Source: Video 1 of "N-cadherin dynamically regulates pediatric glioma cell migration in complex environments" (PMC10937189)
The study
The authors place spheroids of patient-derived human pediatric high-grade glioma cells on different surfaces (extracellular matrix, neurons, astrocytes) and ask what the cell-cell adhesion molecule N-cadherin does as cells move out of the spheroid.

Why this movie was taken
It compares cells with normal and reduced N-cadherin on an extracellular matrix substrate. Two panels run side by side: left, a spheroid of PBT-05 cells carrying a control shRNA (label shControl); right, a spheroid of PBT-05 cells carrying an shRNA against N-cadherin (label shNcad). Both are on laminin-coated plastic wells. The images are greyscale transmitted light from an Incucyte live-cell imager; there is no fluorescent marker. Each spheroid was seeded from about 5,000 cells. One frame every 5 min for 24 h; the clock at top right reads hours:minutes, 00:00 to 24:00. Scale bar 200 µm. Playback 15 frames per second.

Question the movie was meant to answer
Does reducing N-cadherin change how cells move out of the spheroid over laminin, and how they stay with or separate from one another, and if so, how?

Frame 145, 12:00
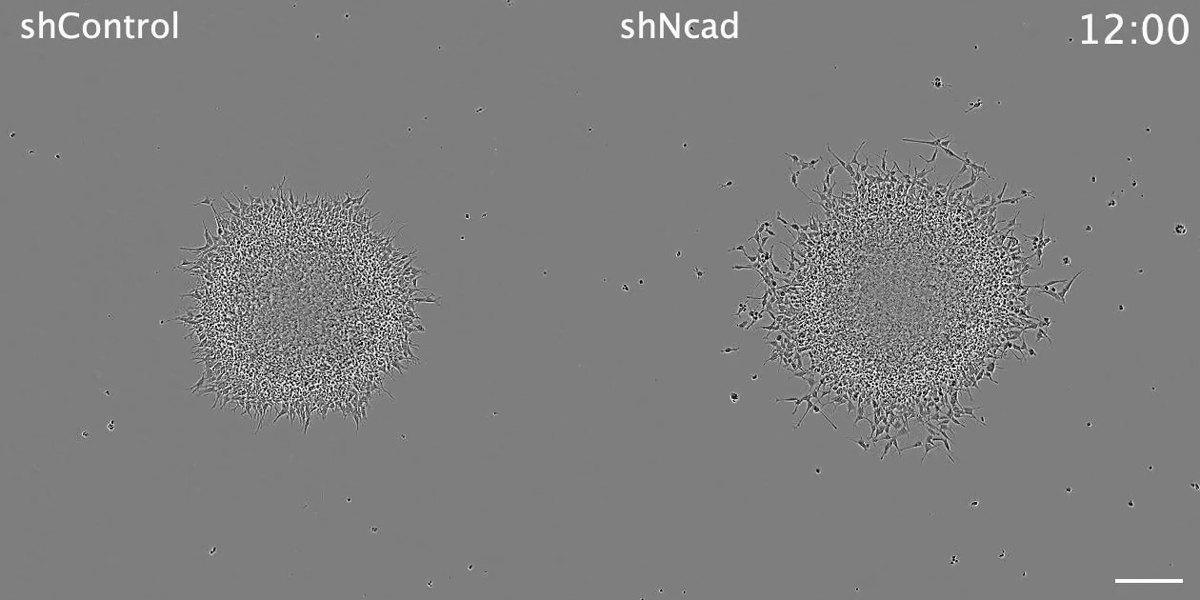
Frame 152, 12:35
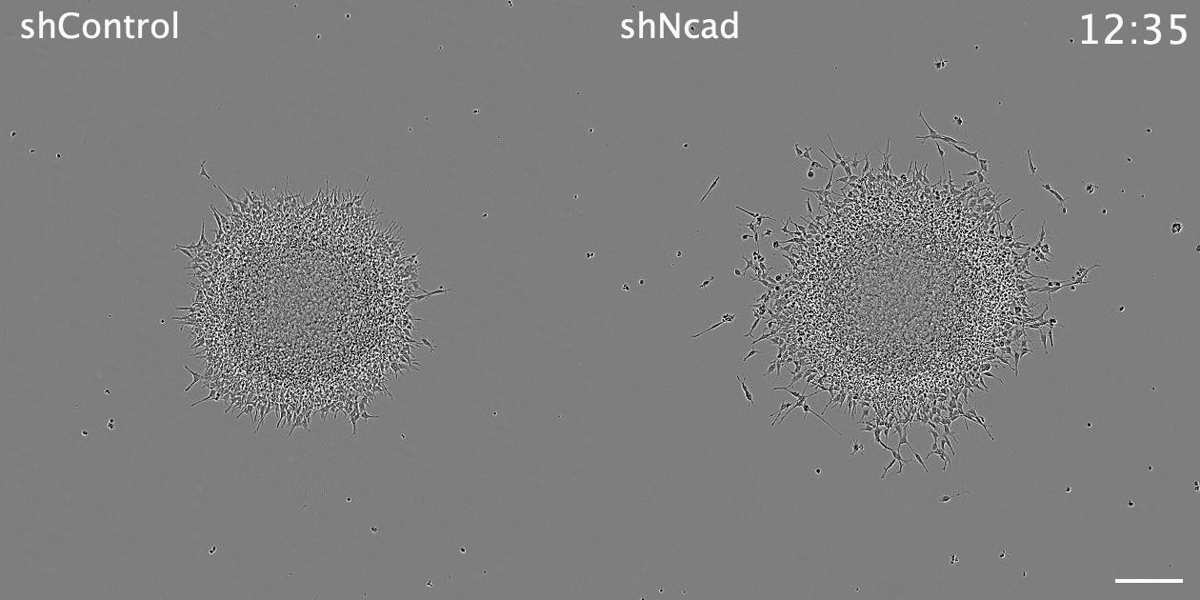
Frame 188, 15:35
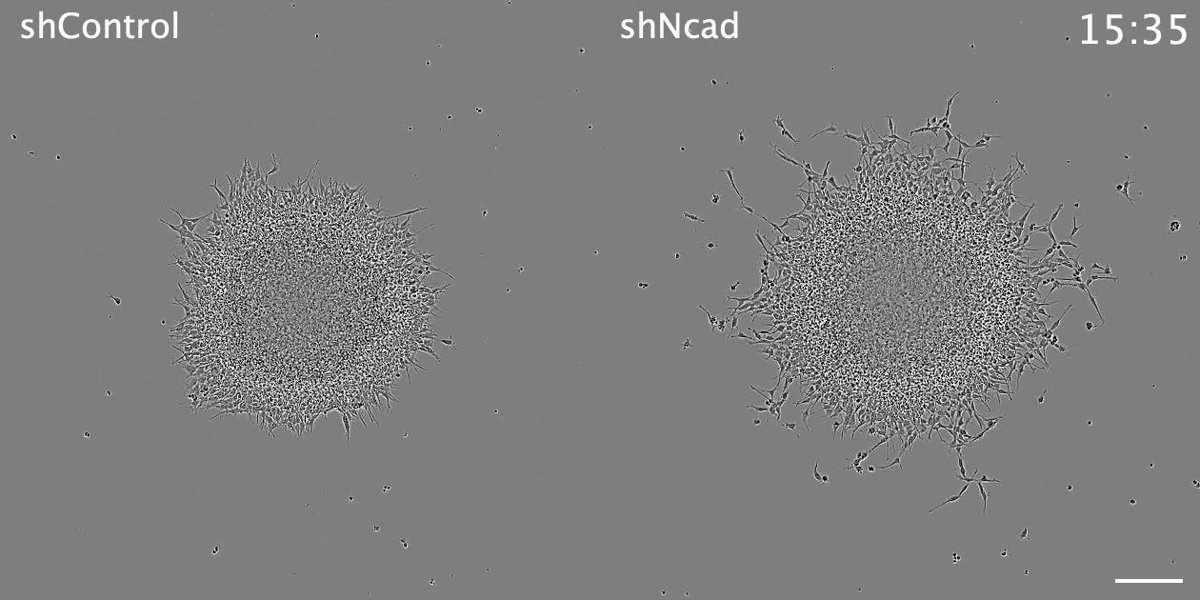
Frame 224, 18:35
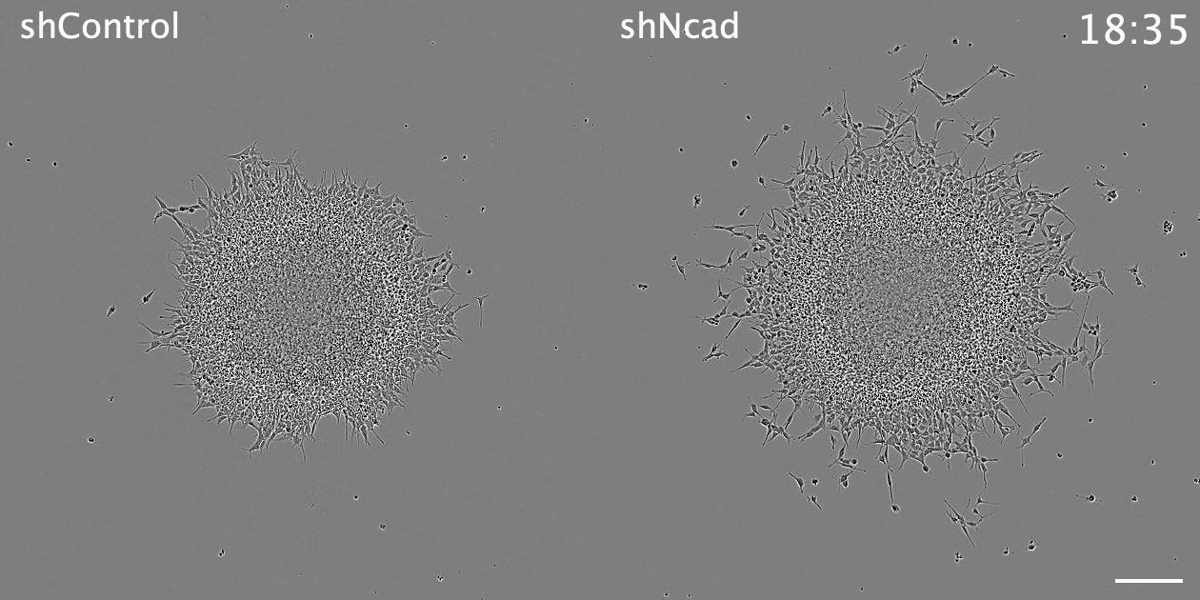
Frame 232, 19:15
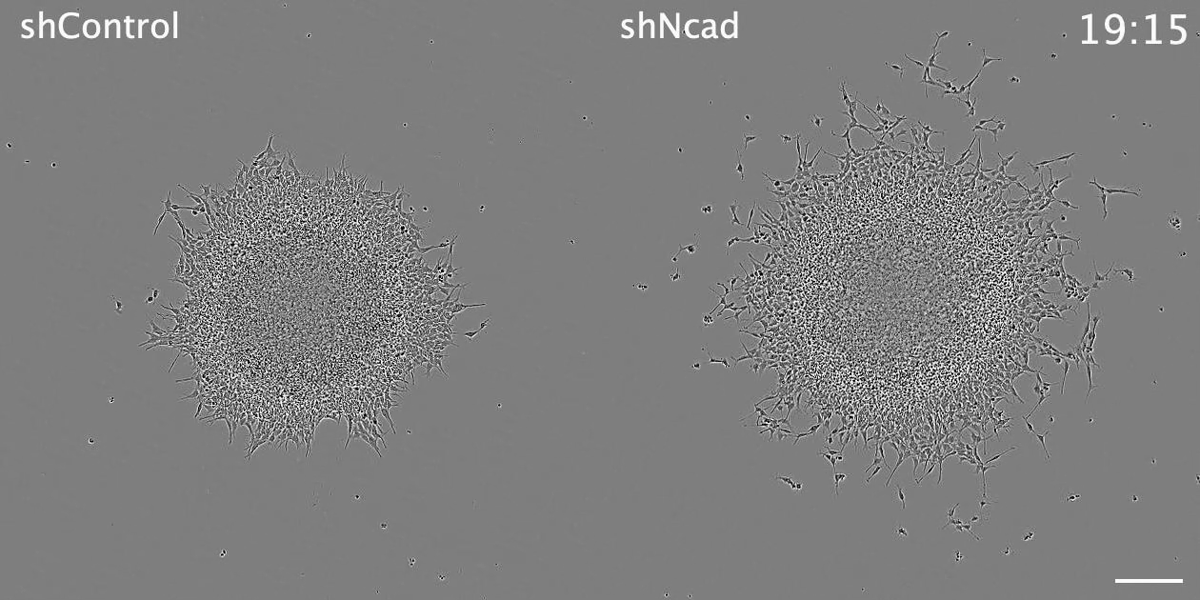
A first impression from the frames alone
Detached groups hold near-fixed outposts instead of migrating away. Seen: a group beyond the upper border occupies roughly the same area from about 11:30 to 20:30, and one beyond the lower border does so from about 17:05 to 23:15. Links and cell shapes within them keep changing, and the dense rim approaches. Inference: release from the spheroid does not give lasting outward movement. Free cells may lose the outward polarity supplied by crowded neighbours, hold one another by weak contacts, or sit on favourable laminin. The knockdown could therefore raise the release rate without raising persistence after release. Membership may turn over, because individual cells cannot be followed across the sheets.

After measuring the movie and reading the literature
Freed tumour cells wander, drifting weakly outward
In one spheroid of N-cadherin-depleted glioma cells, one of two loose groups stayed in place for about five hours until the spreading sheet bridged to it while the other advanced, and the released cells that could be tracked turned often and drifted outward only weakly.

The first reader saw two groups of N-cadherin-depleted glioma cells hold station beyond the spheroid and inferred that release does not give lasting outward movement. The deciding tests, labelled nuclei and isolated cells on the same laminin, cannot be run on this movie, and everything below comes from one spheroid.

One of the two groups held station. After removing a slow image rotation with seven debris marks, the lower group moves 0.7 µm/h radially between 17:05 and 22:00 while the rim facing it advances 15 µm/h. It keeps 4-7 bodies in sampled frames, and 2 of 10 automated tracks stay for more than 3 h, so membership is partly stable. From about 20:40 the sheet bridges to it and it becomes the tip of a finger. The upper group advances about 200 µm between 11:30 and 21:05, with a slower phase after 17:05, and is linked to the sheet at times.

What of released cells in general? In 56 tracks they move 1.7 µm/min but turn often: the median one-hour displacement is 34 µm, with equal radial and tangential spread. A small outward drift remains, 9 µm/h (CI 2-16), overlapping the sheet's own advance of roughly 10-18 µm/h. Several results pull the other way. Single cells sometimes run more than 110 µm outward within two hours, a kymograph streak runs far beyond the lower rim, and my linking loses the fastest cells. The drift is therefore a lower-side estimate.

Does the still group need an anchor? Five independent cells with this motion would leave their centre as still with probability 0.07-0.10, before counting that the group was chosen for being still. Special laminin is unnecessary. Contacts may help, as the cells stay linked, but adhesion and polarity were not measured, and drift does not differ clearly with neighbour number.

Nor is a knockdown effect shown. The control has no large detached group at six sampled times, against four of six for the knockdown. Its few escaped cells also wander and touch the rim again, and their displacements are if anything larger.

The paper reports more single cells, fewer contacts and higher directionality of tracked cells; its review history says dissociated cells were not quantified. Poor polarity of isolated cells is established in neural crest. What is left as new is a modest description of what released glioma cells do, awaiting tracking in both genotypes.

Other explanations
1. Weak mutual contacts hold the group. For: processes link its cells; 7 of 10 in-group tracks move below 1.5 µm/min against a median 1.83 for lone cells; CDH3 RNA rises in knockdown cells. Against: the upper chain is linked too and advances; drift does not differ by neighbour number in the filtered set (+4.9, +12.6, +10.2 µm/h, overlapping CIs). 0.5 as a contributor, 0.15 as the sole cause. Adhesion was not measured.
2. Lost polarity from crowded neighbours. For: lone cells have the lowest mean drift (+4.9, CI -9 to 18; 19 tracks); the unfiltered set rises with neighbour number. Against: differences not significant; only 2 windows within 60 µm of the rim (+50 µm/h). 0.3, untested.
3. Favourable laminin patch. For: one place is occupied for 5 h. Against: other cells cross and leave the area and the null needs no anchor. No substrate readout. 0.05.
4. Steady outward flow with replacement (the stated refuter). Against, lower group: 2 tracks stay over 3 h. For, in part: the upper group does advance, and some single cells run outward. 0.1 overall.
5. Drift or registration artefact. Debris-corrected. Below 0.03.
6. Sparse-sheet impression for the upper group: it looked fixed because its shape recurred while it advanced. 0.7; its slow phase from frame 206 to 254 speaks partly for the reader.

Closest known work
PMC10937189 (source, opened): same cells and movie; more single cells and fewer contacts after knockdown. It does not follow released cells in the parts read.
PMC2913244 (opened, passages; nearest): in Xenopus neural crest, isolated cells have random unstable protrusions and no Rac1 polarity; contacts through N-cadherin polarise outer cells of groups. Same: weak directed movement once alone. Differs: cell type, chemoattractant, and small clusters migrate as well as large groups, unlike the still lower group.
PMC4552721 (opened, passages): cadherin switch, contact inhibition and dispersion in neural crest; no stationary outposts in those passages.
Not opened (search abstracts only): PMC2766073 Cadherin-2 in granule-neuron chains; PMC3367809 chain-migration model; PMC4196730 melanoma dispersal by LPA gradients.
Left as new: only the description, in one glioma spheroid, that tracked released cells drift weakly and that 1 of 2 loose groups waited for the sheet. 6 searches found no report of this; they match titles and abstracts only.

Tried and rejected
Single-landmark registration: left the rotation in; replaced by a seven-mark fit. Fixed-window centroids: biased to the window centre or by labels; dropped. First track set: includes fast inward movers, probably floating debris (5 of its 14 longest tracks go inward, 9 outward), and undefined directionality from static marks; redone with filters. Groups stall while singles escape: not supported, as drift does not differ by neighbour number. Contact with the sheet sets the motility mode: withdrawn, since cells 15-70 µm from the rim move about as far in 30 min as those beyond (26.0 vs 29.0 µm in the knockdown). Control and knockdown free cells move alike: holds at 15 min (20.5 vs 19.7 µm) but control is higher at 30 min (34.6 vs 29.0) and 1 h (53.6 vs 41.8) with only 17 control tracks and debris not fully excluded, so no genotype conclusion is drawn. Video 2 laminin speeds (0.18-0.23 µm/min) differ greatly from free cells here, but microscope, label and sampling interval differ.

